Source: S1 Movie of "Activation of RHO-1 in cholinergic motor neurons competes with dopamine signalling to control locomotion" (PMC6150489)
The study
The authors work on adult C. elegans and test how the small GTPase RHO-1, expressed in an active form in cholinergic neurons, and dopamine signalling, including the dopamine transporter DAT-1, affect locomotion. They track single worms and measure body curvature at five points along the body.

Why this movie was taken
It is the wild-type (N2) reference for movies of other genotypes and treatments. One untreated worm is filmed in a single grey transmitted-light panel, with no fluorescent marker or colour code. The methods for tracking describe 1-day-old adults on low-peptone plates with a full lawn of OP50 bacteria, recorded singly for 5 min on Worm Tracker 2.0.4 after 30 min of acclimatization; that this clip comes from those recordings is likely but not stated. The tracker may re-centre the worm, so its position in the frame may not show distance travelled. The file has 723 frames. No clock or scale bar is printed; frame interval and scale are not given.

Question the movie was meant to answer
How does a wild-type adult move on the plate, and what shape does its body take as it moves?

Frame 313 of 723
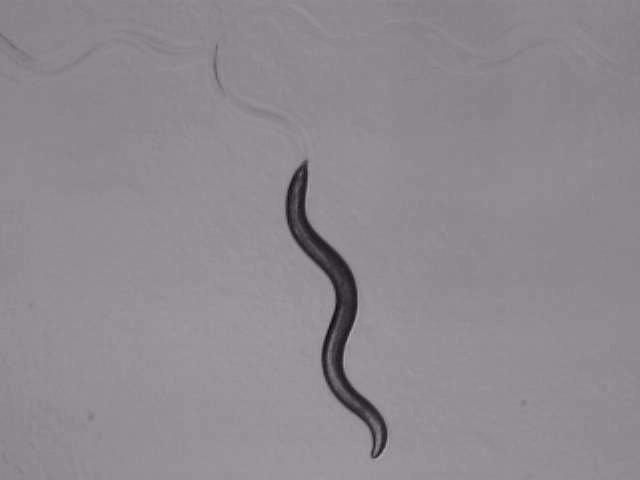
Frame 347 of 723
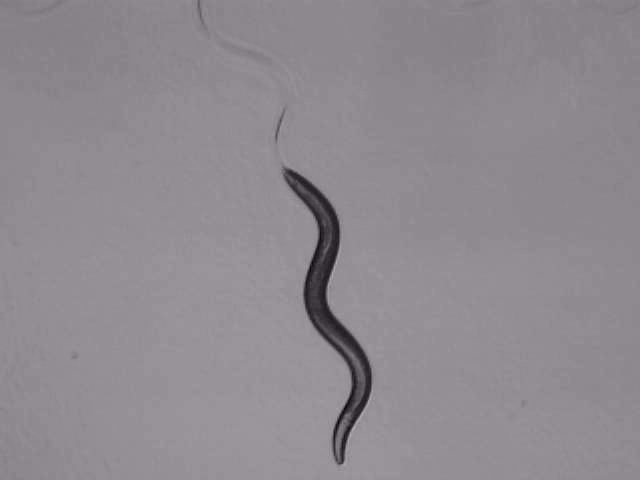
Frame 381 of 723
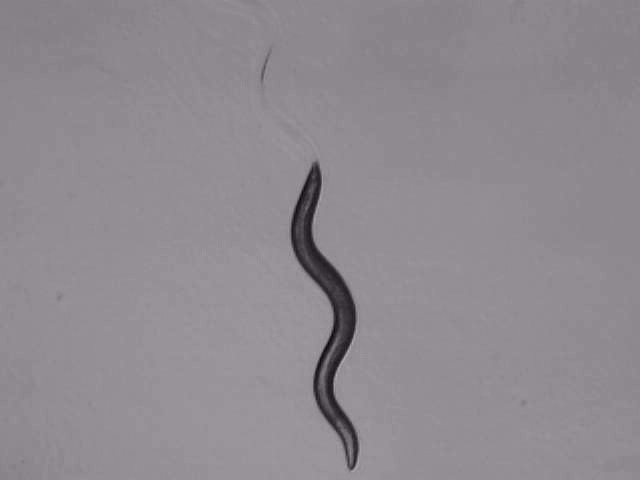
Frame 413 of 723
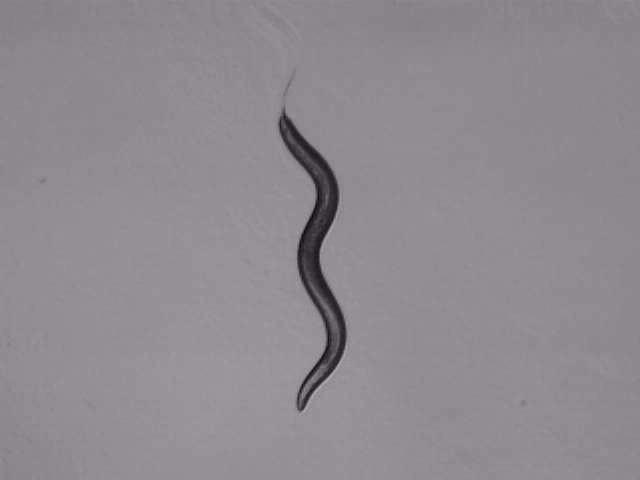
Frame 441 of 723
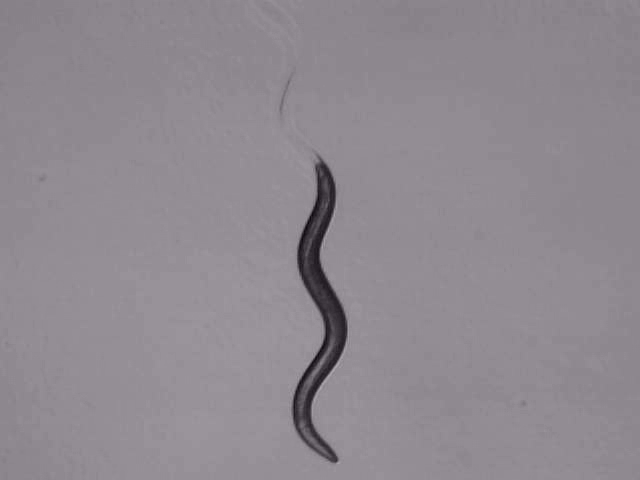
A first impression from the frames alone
The three prolonged head half-waves all bend to the same side, the side toward which the worm's path turns. Seen: most head half-waves last about 30-35 frames, but three are drawn out: one during the first slowdown (about 298-347), one during normal-speed crawling (about 447-501), and one in the second slowdown that was cut short by the reversal (from about 537). In all three the nose and neck point to the same side (frames 331, 496, 587), and the heading drifts toward that side by roughly 45 degrees over the movie. The earlier notes treated the long holds and the gradual turn separately and found almost equal average bend depth on the two sides. Inference: the worm may steer by holding one side longer, and not by bending deeper on it. Three events on one side could still be chance, and two of them coincide with slow travel.

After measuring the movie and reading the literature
Worm holds head bends longer on turning side
In one clip of a normal worm slowly veering right, the right head bend lasted longer than the left in 6 of 7 cycles with about equal average depth, but bend depth affected the turn as well, so holding one side longer is not shown to be how it steers.

The tests that would settle this could not be run: there is no second wild-type movie, and dorsal and ventral cannot be told apart. What follows is one worm.

A crawling worm makes its path with its head. Each bend is passed back along the body, so a turn must come from bends that are longer, deeper, or both on one side. The first reader proposed that this worm veers right by holding right bends longer.

The observation mostly stands. The body axis swings about 45° right, and all three named holds are right bends. However, only two of the three are clearly prolonged: the first is shorter at 10-20% of body length than the left bend before it. Two other long right bends, at 4-62 and 640-692, were missed. Before frame 540 the right bend outlasts the following left bend in 6 of 7 cycles: 42.5 against 33.6 frames (p=0.017), and 28.8 against 24.8% of a body length (p=0.038), at equal average peak depth, 41.6 and 41.0°. A steady sideways offset would have made right bends about a quarter deeper. The result leans on the two longest bends; without them p is 0.073 and 0.15. Along the whole path the length difference is not significant (p=0.20), and it is mostly absent or reversed in the rear half of the body.

The claim that duration steers is only partly supported. The longest hold happens while the worm is nearly stopped and covers 5% of a body length. Across cycles, length and depth explain heading change about equally and nearly completely together, as geometry requires; duration alone gives r=-0.48 (p=0.09). Without the first and the hold cycles, peak depth is the stronger correlate (r=-0.78) and duration gives -0.09. Cycles with the normal-speed hold turn no more than others. Between frames 131 and 380, where most of the turn occurs, right bends had the larger mean bend in 7 of 7 overlapping pairs. One of the reader's refuting conditions is therefore partly met.

Other movies give 0 clean repeats in 4 opened. The dat-1 worm drifts right with a weak duration trend and no distance difference; the double mutant offers 3 bends per side; the dopamine-treated worm holds right bends longer but drifts left; nRHO-1* coils and could not be traced.

The parts of the source paper read and seen pool curvature without regard to side (Figs 4-7 not opened). Shallow turns from changes in undulation wavelength and amplitude are already described, as is steering by asymmetric head bends. What remains new is a count in one animal. I judge it ordinary gradual turning, with a possible but unproven contribution from longer bends.

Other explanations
1) Chance in one worm plus slow travel. FOR: hold 536-616 covers only 5 %L in 80 frames and cannot steer much; 299-344 overlaps a slowdown; P=0.19 for three events; significance lost without the two longest; path-wide lengths p=0.20. AGAINST: right longer in 6 of 7 cycles; 451-503 was at normal speed and covers 34 %L. About 25% for the side bias being chance.
2) Steering only by holding one side longer (first reader). FOR: equal average head depth. AGAINST: depth matters cycle by cycle, hold cycles do not turn more, right bends deeper during the steepest drift, S7 drifts the opposite way, asymmetry fades along the body. About 8%.
3) Fixed head curvature offset or midline bias. FOR: distance-mean curvature varies with body position from -3.8 to +2.3° per 10% L. AGAINST: peak ratio 1.01. About 15% as main cause.
4) Intrinsic dorsal/ventral asymmetry of the rhythm: untested.
Likelihoods overlap because causes can combine.

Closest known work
Nearest: PMC3391229 (opened). Crawling trails are piecewise-harmonic curvature waves with jumps in amplitude, wavevector and phase; it cites Kim et al., where shallow turns come from sudden changes in wavelength and amplitude. Same: half-wave length and depth changes bend the path. Left as new: only the side-by-side duration count with equal average depth, in one worm.
PMC6325537 (opened): steering depends on asymmetric head bends; odour preference is the proportion of time the head is bent to one side. Differs: chip, stimulus, no path.
PMC8560089 (opened): duration asymmetry of bending vs unbending, threshold oscillator. Differs: not left vs right and turning.
PMC7819614 (opened): background on steering by head-swing amplitude and side-specific optogenetics; models slow steering bias.
PMC4653917 (opened): gradual curves avoid acid; no half-wave durations in passages read.
PMC6010301 (opened): SMD and head steering; no duration asymmetry in passages read.
Seen only in searches: PMC13246447, PMC11326294, PMC3567170.

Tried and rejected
A first speed estimate was clipped at 0.667 %L/frame and overstated the distance asymmetry (p=0.001; also affected); replaced by a wider search (r=0.99 with ground speed), and only corrected values are used. One stage jump near frame 535 was missed by registration, so world coordinates were not used for half-wave distances. A first path analysis failed and was redone. A splice at 57-63 was suspected and rejected. Constant offset as sole cause rejected. S2 midlines rejected because of coiling. Not run: more N2 worms, vulva-based dorsal/ventral assignment, the remaining six movies (all other genotypes).

